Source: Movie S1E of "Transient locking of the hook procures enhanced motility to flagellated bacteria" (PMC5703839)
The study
The authors film fluorescently labelled flagellar filaments of bacteria in confining media (soft agar and a liquid crystal) to learn how cells change swimming direction there. A flagellum is a rotary motor in the cell envelope, a short flexible hook and a long helical filament.

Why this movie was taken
It is one of five examples (S1A–S1E) of Salmonella strain EM800, which has a normal motor but only one flagellum, in 0.3% agar at room temperature. The agar matrix is not visible. A cysteine in the filament protein FliC is labelled with Alexa Fluor 546 or 488 (which one is not stated for this movie); signal is shown in green. Filament shape is used to infer rotation: normal (left-handed) means counterclockwise; curly or semi-coiled (right-handed) means clockwise. Single panel, 100x objective, recorded at 193 frames per second (about 5.2 ms per frame); printed clock 0 to 1129 ms. No scale bar. The circular-arrow inset is not explained in the available text; it probably marks rotation direction.

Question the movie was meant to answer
How do the filament's shape, rotation and orientation relate over time to the position, orientation and movement of the cell body in agar?

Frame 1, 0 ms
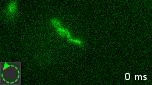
This Salmonella cell swims with a single flagellum. Ions flowing through the motor in the cell envelope drive rotation, the flexible hook passes on the torque, and the stiff FliC helix converts it into thrust. In Salmonella swimming in liquid, counterclockwise rotation keeps the filament in its left-handed normal form and pushes the body. CheY-P binding to the motor switches it to clockwise, and the reversed torque can drive the filament into right-handed semi-coiled or curly forms. With only one flagellum, no bundle can form or fly apart, so each shape change reports on one motor. The experiment asks how such a switch reorients or moves a body hemmed in by agar, whose unseen network probably restricts the cell's turning.

At the start, the filament appears extended: a thin, gently wavy stretch trails from a broader, dimmer segment that is probably the cell body, faintly visible through stray label or autofluorescence. The open wave fits the normal form and counterclockwise rotation, but too little of the helix is resolved to determine handedness. Part of the filament could also lie along or around the body, contributing to the broad segment. A single frame cannot show rotation or swimming direction. The diffuse patch nearby is probably another cell out of focus.

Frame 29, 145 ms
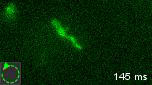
The cell is probably trapped in the agar with its motor still turning: the filament keeps changing shape, yet the body makes no net advance. A freely swimming Salmonella, at roughly 20–30 µm/s, would cover more than a body length in 145 ms, but here the body end stays almost in place and keeps its tilt. The thrust is probably balanced by agar strands blocking the body.

The filament's waves shift sideways, smear into a broad, soft band from about 46 to 98 ms, then sharpen again with the bends in new places. Rotation would do this, with the smear reflecting faster turning within an exposure, though movement out of focus could add to it. Handedness and sense of rotation remain unresolved. The filament stays extended, with no lasting change of form, so there is no evidence of a motor switch yet. Curved signal beside the body at 119 ms keeps open the possibility that part of the filament lies along it.

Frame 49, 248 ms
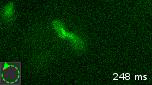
The motor probably keeps turning in one sense while the cell remains stuck. The body end holds its place and tilt, while the free filament bows to one side at 160 ms, hooks the other way by 181 to 196 ms, forms a clear zigzag at 212 ms and blurs again by 248 ms. The broad bows are probably not the helix turning: most of the free filament swings together, about seven to twelve times a second, as it would if it rocked on the flexible hook or were carried round by a slowly rolling body. Rotation is better seen in the finer bends, which move from one frame to the next. At this frame rate their direction of travel is ambiguous over this interval, so the sense of rotation stays open; the unchanged inset arrow is consistent with no switch.

At 212 ms a thin bright line runs along the body's edge into the projecting filament, and the brightest signal often lies near that junction. Labelled filament therefore probably overlaps the body, so stray label alone, as first suggested, is a weaker explanation for the broad segment. Salmonella flagella commonly insert on the cell's side, so a filament in the normal form could pass along the body before trailing; a right-handed filament wrapped around it remains possible.

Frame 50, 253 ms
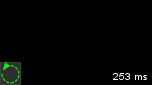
Nothing can be read about the cell or its motor here: the filament, the body, the out-of-focus neighbour and even the background all vanish together within one 5 ms frame, while the clock and inset remain. Bleaching, a filament leaving focus or a cell swimming away would not darken the whole field at once, so this is almost certainly a missing exposure or a blank frame, not a loss of labelled FliC.

The gap is short but not trivial for the motor. In other work, Salmonella filaments turn at roughly 100 Hz or more in liquid, so about half a turn or more could pass unseen, and a motor can reverse within milliseconds. The unchanged inset arrow gives no sign of a switch, but it is an annotation, not a measurement. The last visible state, an extended, blurred filament on a stalled body, therefore stands until the filament is seen again.

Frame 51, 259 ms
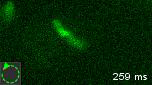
The cell and its labelled filament return together with the neighbour and the background, which confirms that the dark frame was an imaging gap and not a loss of FliC or a cell leaving. The filament again projects from the body as a short, soft band in line with it, much as described before the gap. There is therefore no sign that a lasting change to a curly or semi-coiled form took place in those few milliseconds.

The filament's individual waves are not resolved. The motor is probably still turning, since at about 100 Hz the helix would sweep roughly half a turn within one 5 ms frame and blur into a band, although defocus would look similar. The brightest signal still sits where the two segments meet, consistent with labelled filament overlapping the body near its base. One blurred view cannot reveal handedness or exclude a brief reversal during the gap; the inset arrow is unchanged.

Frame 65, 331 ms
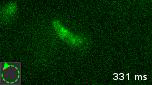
The cell stays stalled while its motor probably keeps turning, but less evenly than a steady 100 Hz. The free filament hooks to one side at 269 ms, lies nearly straight at 284 ms and shows crisp bends in different places at 295 and 305 ms, then broadens into a soft band by 331 ms. If each exposure fills most of its 5 ms frame, a helix at 100 Hz should smear, so the crisp views suggest slower moments, perhaps as agar drags on the filament and loads the motor. A shorter exposure would weaken that argument, and defocus may add to the final blur.

The body end keeps its place and tilt, so this turning produces no net advance or reorientation. The filament returns to an extended, gently wavy shape rather than settling into a curly or semi-coiled form, giving no sign of a lasting switch. Handedness remains unresolved, and the inset arrow is unchanged.

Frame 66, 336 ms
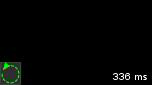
The cell and its motor are again unreadable for this moment: the filament, body, out-of-focus neighbour and background all go dark within one 5 ms frame, just as at 253 ms. That earlier gap ended with everything back in place, so this is almost certainly another blank exposure, not bleaching of labelled FliC or a cell escaping through the agar.

The last visible state was a stalled body with an extended filament blurred into a soft band, probably still turning. A motor can reverse within milliseconds, so a switch could begin unseen here. A lasting change to a curly or semi-coiled form, however, should still show when the signal returns. The inset arrow is unchanged, but as an annotation it does not tell us what the motor did during the gap.

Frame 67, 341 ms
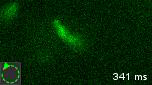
The cell and its labelled filament reappear with the neighbour and background, so the dark frame was again an imaging gap, with no loss of FliC and no cell escaping through the agar. The cell is still stalled, and its motor has probably kept turning. Body and filament form one soft, gently bowed band with no separate waves. A helix rotating during the exposure would give this, though defocus would look similar.

The shallow bend between the narrower and broader ends could be the filament leaning on its flexible hook, or simply the phase at which the turning helix was caught. One view cannot separate these, and neighbouring frames have varied as much. No distinct curly or semi-coiled shape is visible, so there is no evidence that a switch during the gap left a lasting change. However, filament lying close around the body could be hidden in this blur. Handedness remains unresolved, and the inset arrow is unchanged.

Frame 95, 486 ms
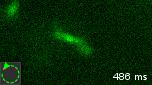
The cell breaks its long stall and backs off, filament end first. Until 440 ms the body keeps its place and tilt while the filament keeps changing shape: it forms a crisp zigzag at 367 ms, hooks to one side by 388 ms, then softens. The motor is probably still turning against a held body. From about 451 ms the whole structure moves, almost all of it by 477 ms: the filament end and the bright junction both shift by about a fifth of the structure's length. The segment taken as the body also swings by very roughly 30°, its former end fading as it leaves.

Because both ends move while the neighbour stays nearly still, this is more than one rotation phase or stage drift. A motor that reversed to clockwise while its filament was still left-handed would pull the cell in just this direction, before any change of form. That is a guess, since the inset arrow is unchanged and no curly or semi-coiled form appears; recoil from an agar strand could also do it. With the far end now broad and dim, body and filament are harder to tell apart, so tilting out of focus could mimic part of the swing.

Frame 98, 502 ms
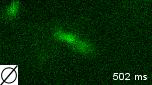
The motor may be about to switch, and the authors no longer assign it a direction: the inset's rotation arrow holds through 497 ms, then gives way at 502 ms to a struck-through circle. In two sibling examples the same mark covers stretches in which the filament visibly moves and changes shape, so it more likely means an unreadable or changing filament than a stopped motor.

The filament itself shows no clear stop. A halted helix in focus should sharpen into fixed waves, but the segment away from the bright junction stays broad and dim, so the filament is either still turning or out of focus. No curly or semi-coiled form can be made out.

The cell keeps its new tilt and makes no clear advance over these 16 ms, which makes the shift seen by 486 ms less likely to be flicker. Faint signal at its former end has been fading since about 460 ms and is weak but still detectable at 502 ms, perhaps as body or overlying filament moves away or leaves focus.

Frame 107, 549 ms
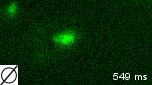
The filament is probably drawing in toward the cell, the strongest hint so far of a change of form. The outer segment bends more sharply, shortens and fades, losing most of its signal between about 508 and 544 ms, while the bright segment near the junction tilts slightly the other way. By 538 ms only a compact, brighter patch remains, and it persists at 549 ms. Total signal rises only about a tenth and the neighbour barely brightens, so labelled FliC has been gathered in and not lost.

The patch is about as long as the segment taken as the body and lies near the old junction, so the filament may now be folded back along the body. In a sibling example of the same strain in agar, where the body is easier to see, the filament does draw back onto a nearly fixed body under the same struck-through mark. In other work, a switch to clockwise rotation converts the filament to right-handed forms, which could bring it close in this way. An extended filament tilting toward the optical axis would look similar, however, and no coil is resolved. The struck-through circle remains, so the motor's direction is still unassigned.

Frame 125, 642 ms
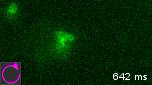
The filament is now swinging round to the cell's flank, and the motor has probably switched to clockwise. From about 559 ms labelled signal spreads out of the compact patch to one side, and from 565 ms most of the projecting signal lies beside the cell instead of off the end where the filament used to trail. By 595 ms the outline is a fork: two short arms meeting at a bright point, with a dimmer, broader tail. This outline broadly persists to 642 ms, unlike the earlier extended wave.

The two arms together are about as long as the body and hold its place near the old junction, so they are probably body with overlapping filament, and the tail the filament turning partly out of focus. The reverse, with the body tilted down into the tail, is not excluded. Tight turns of a semi-coiled or curly filament near its base could add to the fork, but no complete coil or handedness is resolved.

The struck-through circle lasts through 637 ms, and at 642 ms a circular arrow replaces it, apparently drawn clockwise. It presumably records the authors' reading of the filament's shape, so it is not independent proof. The roughly 140 ms without an assigned direction more likely reflects an unreadable shape than a motor stopped throughout.

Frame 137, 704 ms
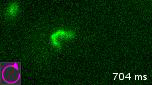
The filament keeps swinging round the cell and now looks strongly curved, which strengthens the case for a lasting change of form. The fork becomes a T by 663 ms; its dim tail then sharpens into a bent thread by 683 ms and a sharp hook by 694 to 704 ms. Over this time the projecting signal moves steadily from the cell's flank toward the end that faces the neighbour. One arm of the fork hardly moves and stays broader and dimmer than the hook, so it is probably the body, with the hook a filament bending away from it.

This bend is broader than the gentle waves seen earlier, as part of a right-handed turn could be, but filament bowed around the body or an agar strand would look similar. Handedness is unresolved and the clockwise arrow is unchanged.

The hook keeps its general shape over the last 20 ms, suggesting slow turning, perhaps because agar loads the motor. Part of the sharpening is probably the filament entering focus. The cell as a whole has not advanced.

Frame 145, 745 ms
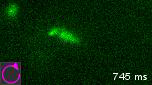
The filament completes its swing to the cell's other end while the motor is still annotated as clockwise. Over 41 ms the hook's tip passes round to the end facing the neighbour and opens out, leaving a short curved tip that is nearly flattened by 745 ms. Meanwhile the arm opposite the tip brightens, broadens and tilts by very roughly 10 to 30°, ending as a compact rod about as long as the body.

The rod is probably the body overlapped by labelled filament. It lies close to where the compact patch lay, so the filament seems to have gone from one end of a nearly held body, along its flank, to the other end, with the body turning much less. In sibling examples where the body is clearer, the filament changes ends in a similar way. The body turning nearly around while the filament stayed on the same end is not excluded, because the two overlap throughout. Return to an extended form is under way or complete, so the sharp hook alone is weaker evidence for a lasting right-handed form than the last note suggested.

The change is gradual, which favours a slow swing against the agar over an abrupt one, although fast rotation sampled at 193 frames per second could alias.

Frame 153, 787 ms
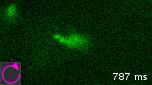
The cell is starting to slide through the agar, broad end first, while the motor remains annotated as clockwise. The whole labelled structure moves away from the neighbouring cell, roughly along its own long axis, by about a quarter of its length in 42 ms. Both ends move, so this is more than a change of shape, whereas the neighbour and a faint out-of-focus patch beside the cell stay put. A right-handed filament turning clockwise pushes a cell from behind, as counterclockwise rotation of the normal form does, so this direction fits a filament now trailing from the other end. Release of bent agar strands could also contribute.

The filament is probably still turning: its curved tip opens out by 766 ms and becomes a narrow, oblique strand by 782 to 787 ms. Meanwhile the opposite segment spreads into a soft fan. A rigid body in focus would not widen this way, so the body is probably partly out of focus or overlapped by a sweeping helix. No coil or handedness is resolved.

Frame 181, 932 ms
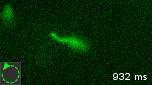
The motor has probably switched back to counterclockwise, letting the filament return to its extended, left-handed normal form. The filament gives direct evidence of two forms. From about 803 to 839 ms its bends are shallow and only about half as far apart as in the extended wave seen during the stall. In related E. coli filaments the curly form has a pitch of about 1.3 µm against 2.5 µm for the normal form [PMC7522084], so a curly filament fits well. By 860 ms a single taller, wider arch has replaced them. The annotated arrow changes only at 881 ms, so conversion probably began before the authors' mark. Projection still hides handedness.

The cell first stops advancing, then slips back filament end first by about an eighth of its length between roughly 829 and 870 ms. A motor already turning counterclockwise, with its filament still right-handed, would pull it this way, though recoil of the agar is as possible. From about 890 ms it recovers the loss, with little net movement over the whole interval, so the slide proposed at 787 ms did not become an escape.

The filament keeps turning afterwards: its arch gives way to a sharp crosswise bend at 896 to 911 ms, then to a gentle wave at 932 ms that resembles the earlier extended form.

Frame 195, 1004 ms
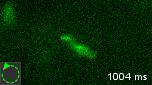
The cell is moving again, probably pushed by its filament under counterclockwise rotation. The labelled structure slides away from the neighbour, mostly along its own axis, by about a quarter of its length in 72 ms. Its narrow end advances fairly steadily while the neighbour barely shifts, so this is not just one rotation phase or stage drift. The axis also turns by roughly 10°, mostly before about 975 ms, perhaps as agar deflects the cell.

The broad end leads and the thin, wavy end trails, as expected if a normal-form filament pushes a body overlapped by labelled FliC, though blurred filament alone could look similar.

The filament probably keeps turning: its bends fade at 968 ms and return sharply by 994 ms in different places. The shape stays extended and the arrow is unchanged, giving no sign of another switch; handedness remains unresolved.

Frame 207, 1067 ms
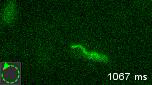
The cell is now swimming through the agar, probably pushed by a normal-form filament under counterclockwise rotation. Its broad end leads and its thin, wavy end trails as the whole structure advances by about a third of its length in 63 ms, nearly twice as fast as before 1004 ms. If body and visible filament together span about 5 µm, a guess without a scale bar that fits the two or so normal waves they span, this is roughly 25 to 30 µm/s, close to free swimming, so the agar is offering little resistance here.

The filament's bends keep changing position, as expected of a turning helix, until 1067 ms, when one thin open wave stands out sharply behind a broad, dimmer front. Its bends are about twice as far apart as those at 803 to 839 ms, which supports a return to the normal form. The contrast between wave and front supports reading the front as the body, with labelled filament overlapping it, over blurred filament alone.

The axis turns by less than 10°, perhaps from agar deflection or body wobble. There is no sign of a switch: the filament stays extended and the arrow is unchanged. Handedness is still unresolved.

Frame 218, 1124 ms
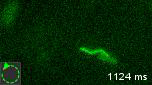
The cell keeps swimming, with its body probably leading and its normal-form filament pushing from behind under counterclockwise rotation. The whole structure advances by roughly a fifth of its length in 57 ms, on average about 40% slower than in the previous interval, with the slowest stretch between about 1082 and 1109 ms and quicker movement after it. Its axis holds its direction to within several degrees. The pauses suggest a path that is open but uneven, as agar pores would be, although the thrust could also vary.

The labelled filament now shows more clearly that it overlaps the body. At 1103 ms a thin bright line continues from the trailing wave along one edge of the broad, dim front, and by 1124 ms it runs along the opposite edge. A filament inserted on the side or toward the front would do this as its helix turns and, as known from swimming cells in liquid, the body counter-rotates. Hence the dim front is probably the body, not just blurred filament. A tightly wrapped form is less likely because the open wave extends well behind.

The bends soften and sharpen in new places, as turning would produce, but handedness and the motor's attachment point remain unresolved. The arrow is unchanged.

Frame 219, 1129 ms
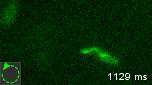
The motor is probably still turning counterclockwise and pushing the cell as the movie ends. Between these neighbouring frames, the trailing filament's crest and trough both shift away from the body by roughly a third of a wave, as a left-handed helix turning counterclockwise would make them do. If that is a third of a turn in 5.2 ms, the helix rotates at about 60–70 Hz relative to the field. The swim since about 1000 ms agrees: most bend movement runs away from the body, strongest at apparent rates of about 55–70 Hz. Two-thirds of a turn the other way would look the same, so this supports the direction without proving it.

The thin bright line along the body's edge gives way to a bright patch near its middle, consistent with overlapping filament sweeping across it. Forward movement is too small to measure in one frame.

Overall, this cell moved from a stall, through a probable clockwise episode in which its filament swung from one end to the other, to counterclockwise swimming. Switching may have helped free it, but one cell cannot show that.

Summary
This Salmonella cell has one ion-driven motor, whose torque passes through a flexible hook to a helical FliC filament. In other work, counterclockwise rotation of the normal filament pushes the cell, while CheY-P-induced clockwise rotation can convert the filament to right-handed forms.

From 0 to about 445 ms the filament kept changing phase and rocking, probably rotating, while the body stayed put, presumably held by agar. From about 451 ms the cell tilted and backed off, filament end first, by about a fifth of its length. The inset gave no direction from 502 to 637 ms, as the labelled filament shrank to a compact patch and then spread along the cell's flank. With the inset clockwise from 642 ms until it turned counterclockwise at 881 ms, the filament swung on to the end facing the neighbour, the cell slid broad end first, and the filament's bends became half as widely spaced (about 803 to 839 ms). It slipped back slightly as the wider wave returned, then swam off from about 932 to 1129 ms, its broad body leading and its open wave trailing. The signal vanished at 253 and 336 ms because those frames were blank.

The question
The movie answers it partly. An extended filament accompanied both a stalled body (0 to about 445 ms) and forward swimming (932 to 1129 ms), so shape and rotation alone did not determine progress; the body's position in the agar and the end from which the filament pushed probably mattered too. Between these states the projecting signal moved continuously from one end of the cell, round its flank (about 565 to 650 ms), to the other (about 720 ms), while a short bar the size of the body stayed near the same place. The filament therefore probably changed ends on a body that turned much less. That order suggests that clockwise rotation helped free the cell, without proving it. Halved bend spacing supports a real change of form, but handedness was never resolved, directions rest mainly on the inset, body and filament overlap between about 486 and 932 ms, and this is one cell.

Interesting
1. The cell may have reversed by moving its filament, not by turning its body. Two sibling examples also show filaments changing ends on a body that is easier to see. In other work, stuck E. coli escape by 180° reversals without reorienting the body [PMC7522084], and filaments can roll from tail to head of a jammed cell even without a switch [PMC7326100]. Moderate confidence, since a body turning end over end would look similar; a separate body stain with three-dimensional imaging would test it.

2. The cell moved filament end first just before each annotated change: from about 451 to 477 ms and from about 829 to 870 ms. A motor that reverses before its filament changes handedness would pull the cell this way. Low confidence, since agar recoil could do the same; independent readout of motor direction would separate them.

3. The filament seems to run along the body, since a bright line changes edges between 1103 and 1124 ms. This suggests insertion on the side or near the front, with the body counter-rotating. Fairly confident of overlap, less so of the insertion site; labelling the motor and body would locate it.

